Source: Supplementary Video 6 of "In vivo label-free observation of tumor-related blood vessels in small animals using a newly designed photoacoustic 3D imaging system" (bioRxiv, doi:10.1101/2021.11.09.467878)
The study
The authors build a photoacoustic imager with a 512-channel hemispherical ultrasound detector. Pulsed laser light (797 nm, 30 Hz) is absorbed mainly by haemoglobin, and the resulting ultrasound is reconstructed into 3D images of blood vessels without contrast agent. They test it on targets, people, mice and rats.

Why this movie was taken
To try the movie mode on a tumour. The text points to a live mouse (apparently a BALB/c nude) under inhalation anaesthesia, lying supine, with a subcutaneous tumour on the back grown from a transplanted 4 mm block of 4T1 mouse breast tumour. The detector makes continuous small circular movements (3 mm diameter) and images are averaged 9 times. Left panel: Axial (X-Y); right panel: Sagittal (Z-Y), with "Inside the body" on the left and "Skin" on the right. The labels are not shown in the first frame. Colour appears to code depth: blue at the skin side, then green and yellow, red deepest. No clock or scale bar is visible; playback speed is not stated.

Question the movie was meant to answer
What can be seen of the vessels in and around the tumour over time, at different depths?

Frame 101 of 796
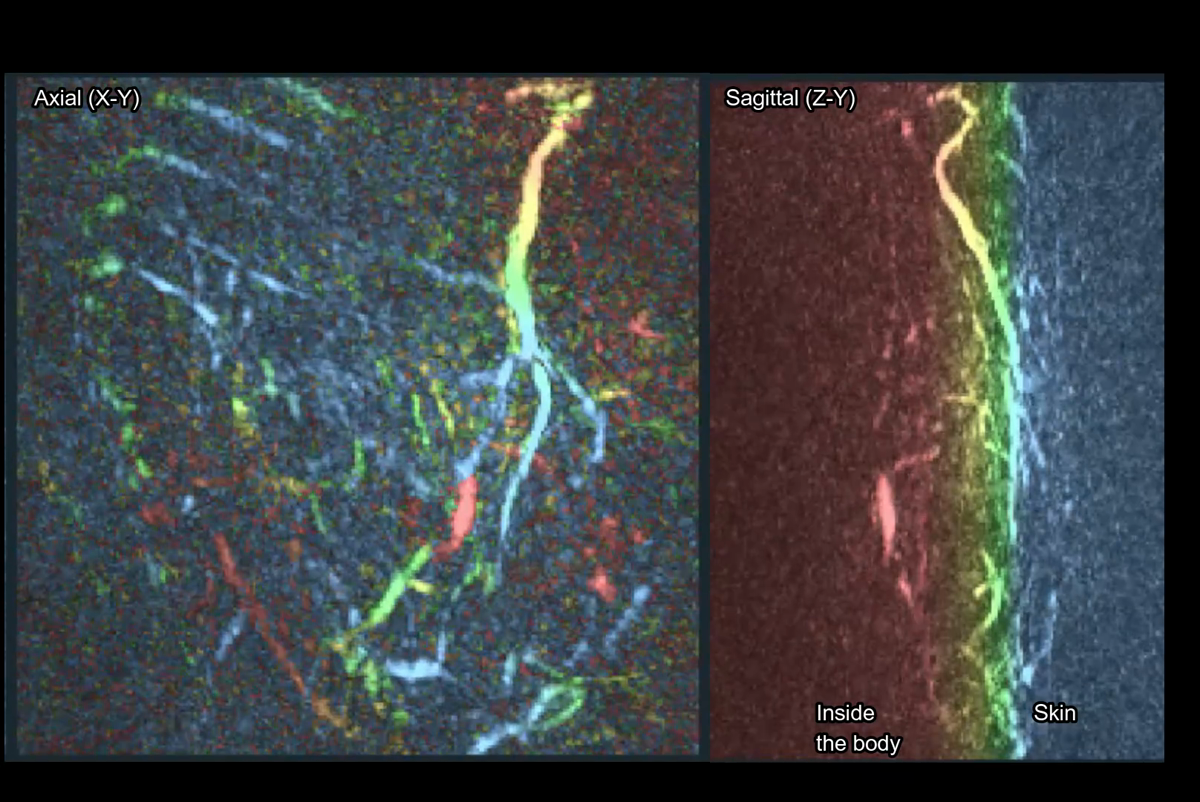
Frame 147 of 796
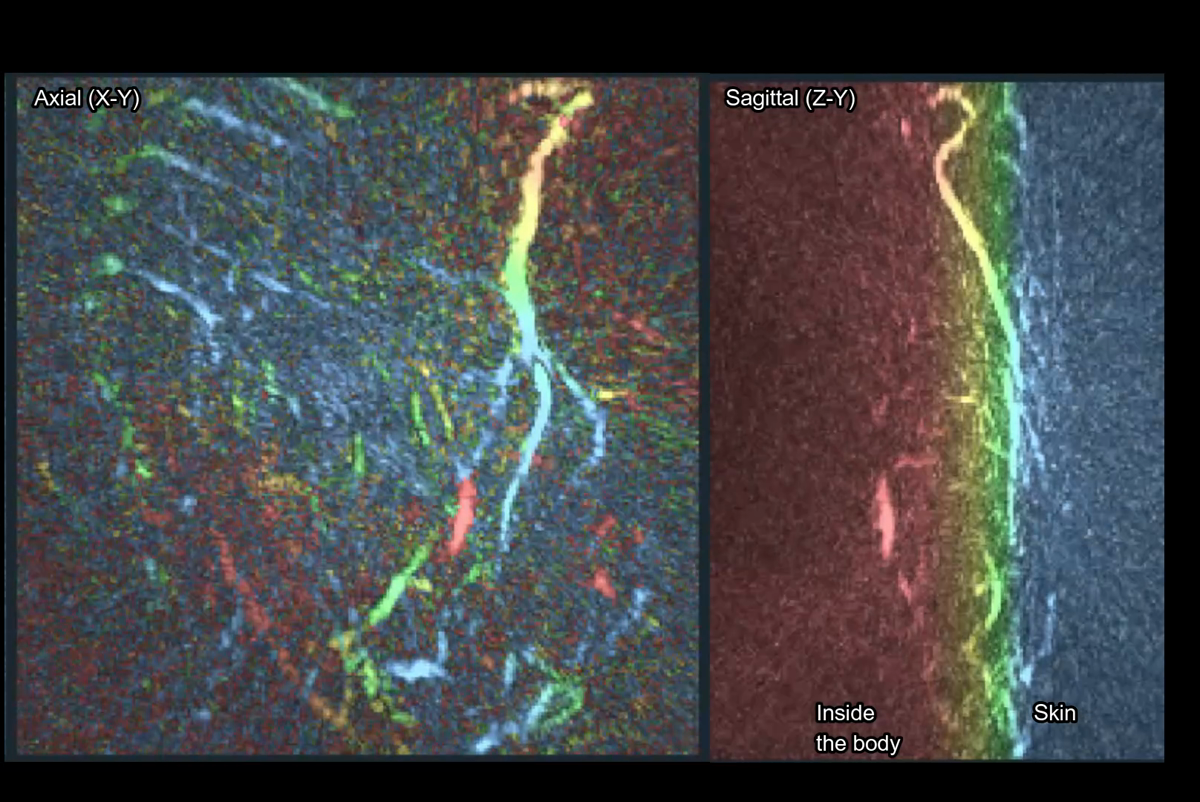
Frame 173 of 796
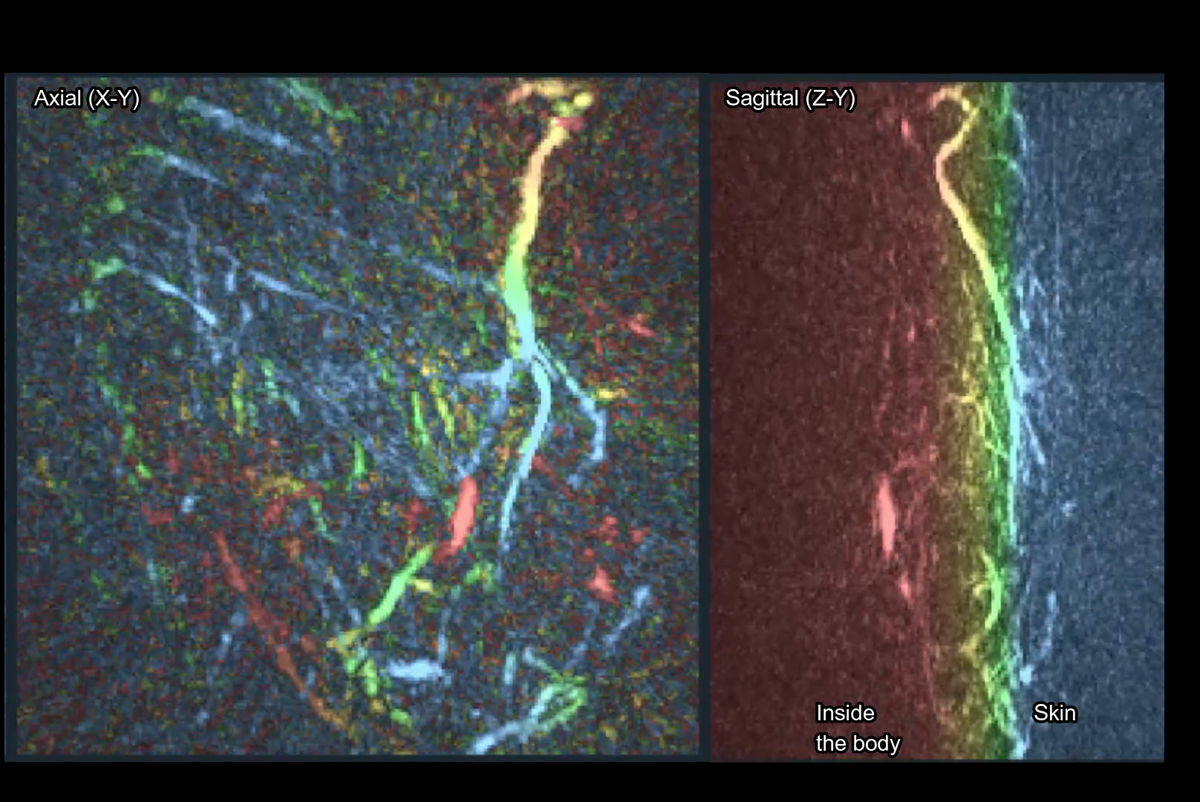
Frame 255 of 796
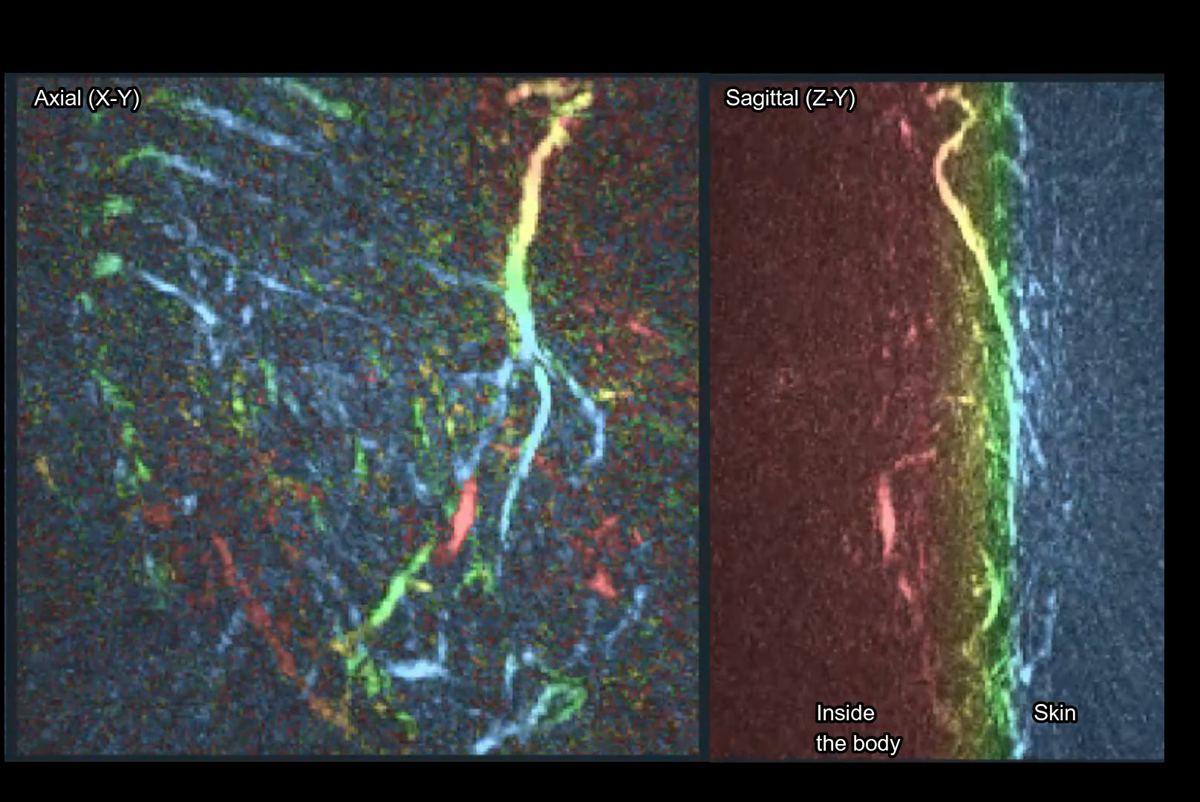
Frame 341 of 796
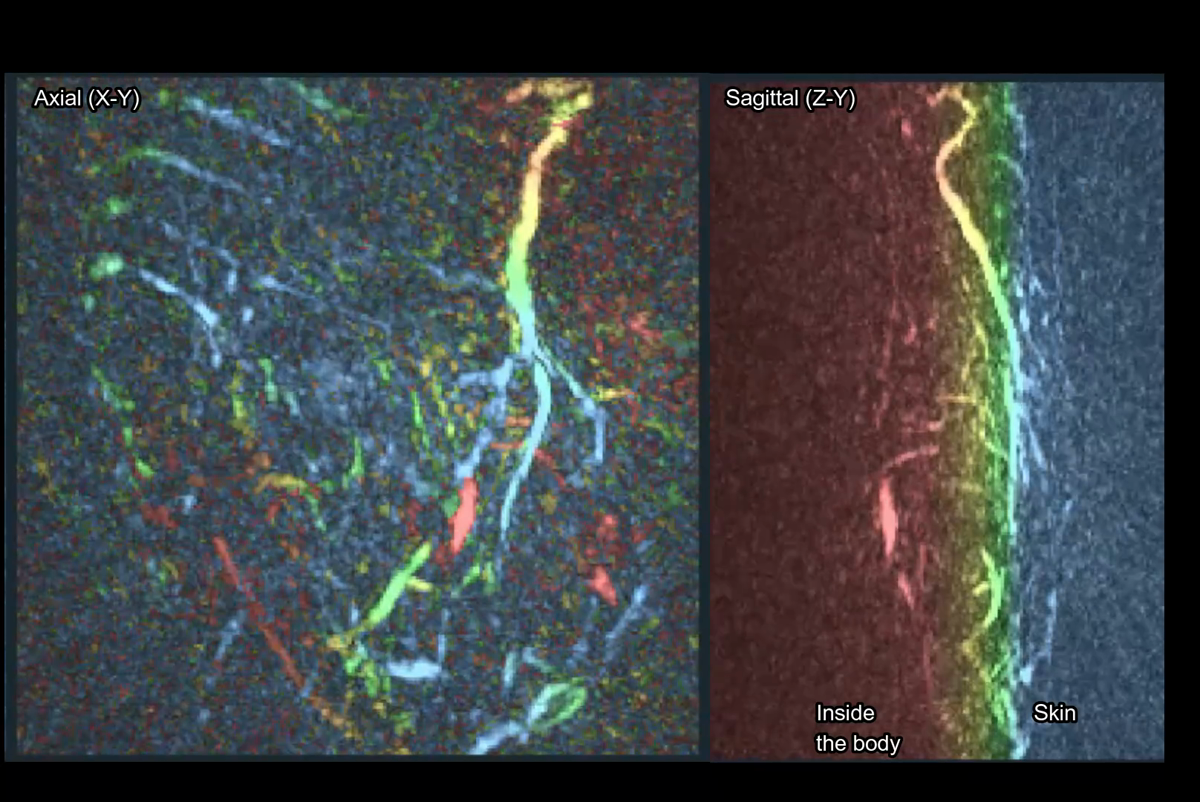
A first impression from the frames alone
The deep oscillation is nearly symmetric and strikingly regular, unlike typical breathing under anaesthesia. By the turning points in the notes, ten cycles span frames 43 to 795, a mean of about 75 frames. The outward half takes about 36 frames on average and the return about 39, with no long rest at either end. Anaesthetised mice usually show a short inspiration followed by a long expiratory pause, and averaging nine pulses (0.3 s at 30 Hz) should not turn that into a near-sine wave if the cycle lasts 2.5 s. The shape therefore weakens the notes' breathing interpretation. Alternatives are a ventilator, a resonant or viscoelastic tissue response, or the detector's circular path acting through a sound-speed error that shifts deep structures while leaving shallow ones in place.

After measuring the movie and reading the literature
Deep vessel sways evenly, not from detector circling
In one mouse, a deep vessel near a tumour rocks in an almost perfect sine wave for ten cycles of about 75 frames; this is not the detector's own circling and lacks the pause of ordinary breathing under isoflurane, but breathing was not recorded and its cause is unknown.

Cause first: the tests that would decide it (a respiration trace, a stationary-detector run, a post-mortem run) do not exist for this movie. Everything below is one vessel arm in one movie of one live mouse.

In a mouse carrying a 4T1 tumour, a thin deep vessel rocks along the body axis for ten cycles of about 75 frames, at 4 of 4 tracked columns, interval CV 2.3%. The first reader's shape is confirmed. The second harmonic is 7% of the first and below 30% in 10 of 10 cycles; half-cycles of 36.4 and 38.8 frames do not differ significantly. Single cycles vary more than the average suggests. A second arm moves too, but its phase is too noisy to claim.

Two claims needed testing. First, the detector. A rotating brightness mode at 11.94 frames is over three times stronger than at any of 184 other frequencies and keeps its period in both halves; this is inferred to be the orbit. The vessel period is 6.29 of these turns, and 75-frame brightness does not rotate. An orbit artefact is very unlikely. The predecessor turned 3 times per second, against 2.5 here at 30 frames/s, so the authors' 2.5 s clock is supported within about 20%.

Second, breathing. The sliding average is 17-19 frames, about 0.6 s at 30 frames/s, not the 0.3 s assumed. Even so, a 200 ms breath would keep a second harmonic of 69%. Isoflurane mice are described as taking such breaths, at variable rates of 30-60 or 40-80 per minute. Ordinary snatched breathing is therefore rejected by shape. Pause-free breathing is not: a 40/60 wave gives 8%. The authors' argument from rate, using 160 per minute, is weak.

One result went against my first reading. The motion is not strictly local: 4 of 8 other regions, including trunk vessels, share the period at 0.2-0.9 px; ribs, left flank and the lower deep segment are not phase-locked. That fits the authors' phrase 'movement of the body' and raises breathing. Gut motility remains slightly ahead, about 45% against 38%; published intestinal rates of 37-40 per minute are too fast, and no gut is visible.

Fig. 8, the text and both tables were examined. The paper reports the oscillation, period and non-respiratory guess, with no waveform found. What is left as new is small: the shape, the orbit separation and the shared weak motion.

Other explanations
(1) Breathing of an unusual, pause-free form moving abdominal contents and, weakly, superficial vessels: about 38%, raised. FOR: 4 of 8 other regions share the period; motion mostly along the body axis; low rates are normal under isoflurane, 30-60/min (PMC6154312) or 40-80/min (PMC6555631), so the authors' comparison with 160/min does not exclude it; a 40/60 pause-free wave gives h2/h1 0.078, as observed. AGAINST: both sources describe snatched breaths of about 200 ms at a variable rate; a 200 ms breath in 2.5 s after a 19-frame average keeps h2/h1 0.69, and 15/25/60 keeps 0.50; observed 0.073; rib region is not phase-locked (0.33-0.50), though the back rests on the tray. (2) Ventilator: about 7%; 33/50 with a short rest gives 0.122, 35/50 gives 0.106, 40/50 gives 0.068, so a ventilator-like shape is not excluded by waveform; the text states only inhalation anaesthesia. (3) Detector orbit or sound-speed error: about 3%; wrong period; another deep segment is still. (4) Aliasing or orbit-breathing beat: about 2%; noise differences show a sliding average of 17-19 frames, not block updates, and the arm stays 6-10 px FWHM through the cycle. (5) Resonance, viscoelastic response, vasomotion or other: about 5%; no driver identified.

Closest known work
Nearest: the source preprint itself (read in parts): same oscillation, period and non-respiratory guess. Left as new: only the waveform and regularity in one vessel, the separation from the orbit, and the finding that weak motion is shared by superficial vessels. PMC6154312 (opened) and PMC6555631 (opened): isoflurane mice take about 200 ms breaths, variable, 30-60 or 40-80/min; MRI. PMC6396844 (opened): predecessor PAI-05, FM mode 3 rotations/s on a 3 mm circle; no mouse oscillation in the parts read. PMC7817771 (opened): mouse intestinal contractions 36.7/min ex vivo, about 40/min in unanaesthetised mice; similar kind, faster. PMC5974565 (opened): breathing recovered from optoacoustic mouse images; whole-image motion, not one vessel. PMC9614935 (opened): renal-pelvis peristalsis; no usable rate in passages returned. PMC10911610 (opened): respiratory monitoring; no decisive waveform number in passages.

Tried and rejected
Orbit at 75 frames: rejected; a first fit on raw brightness had R2 0.30 with gradient phases not in quadrature, and the vessel-normalised fit is elliptical (58 degrees), not an ideal circle. Phase winding as proof of rotation: rejected as non-specific, 72 of 184 null frequencies. Strictly local motion: rejected, 4 of 8 other regions share it. Block-average aliasing: rejected. Repeated frames: 72 of 397 steps, irregular, too short to shape the wave. Brightness bursts as breaths: little correlation with displacement outside the deep arms, |r| at most 0.34, so no breathing trace was recovered. 60 frames/s capture (period 1.25 s): not excluded directly; it implies 5 orbit turns/s against 3 in the predecessor.

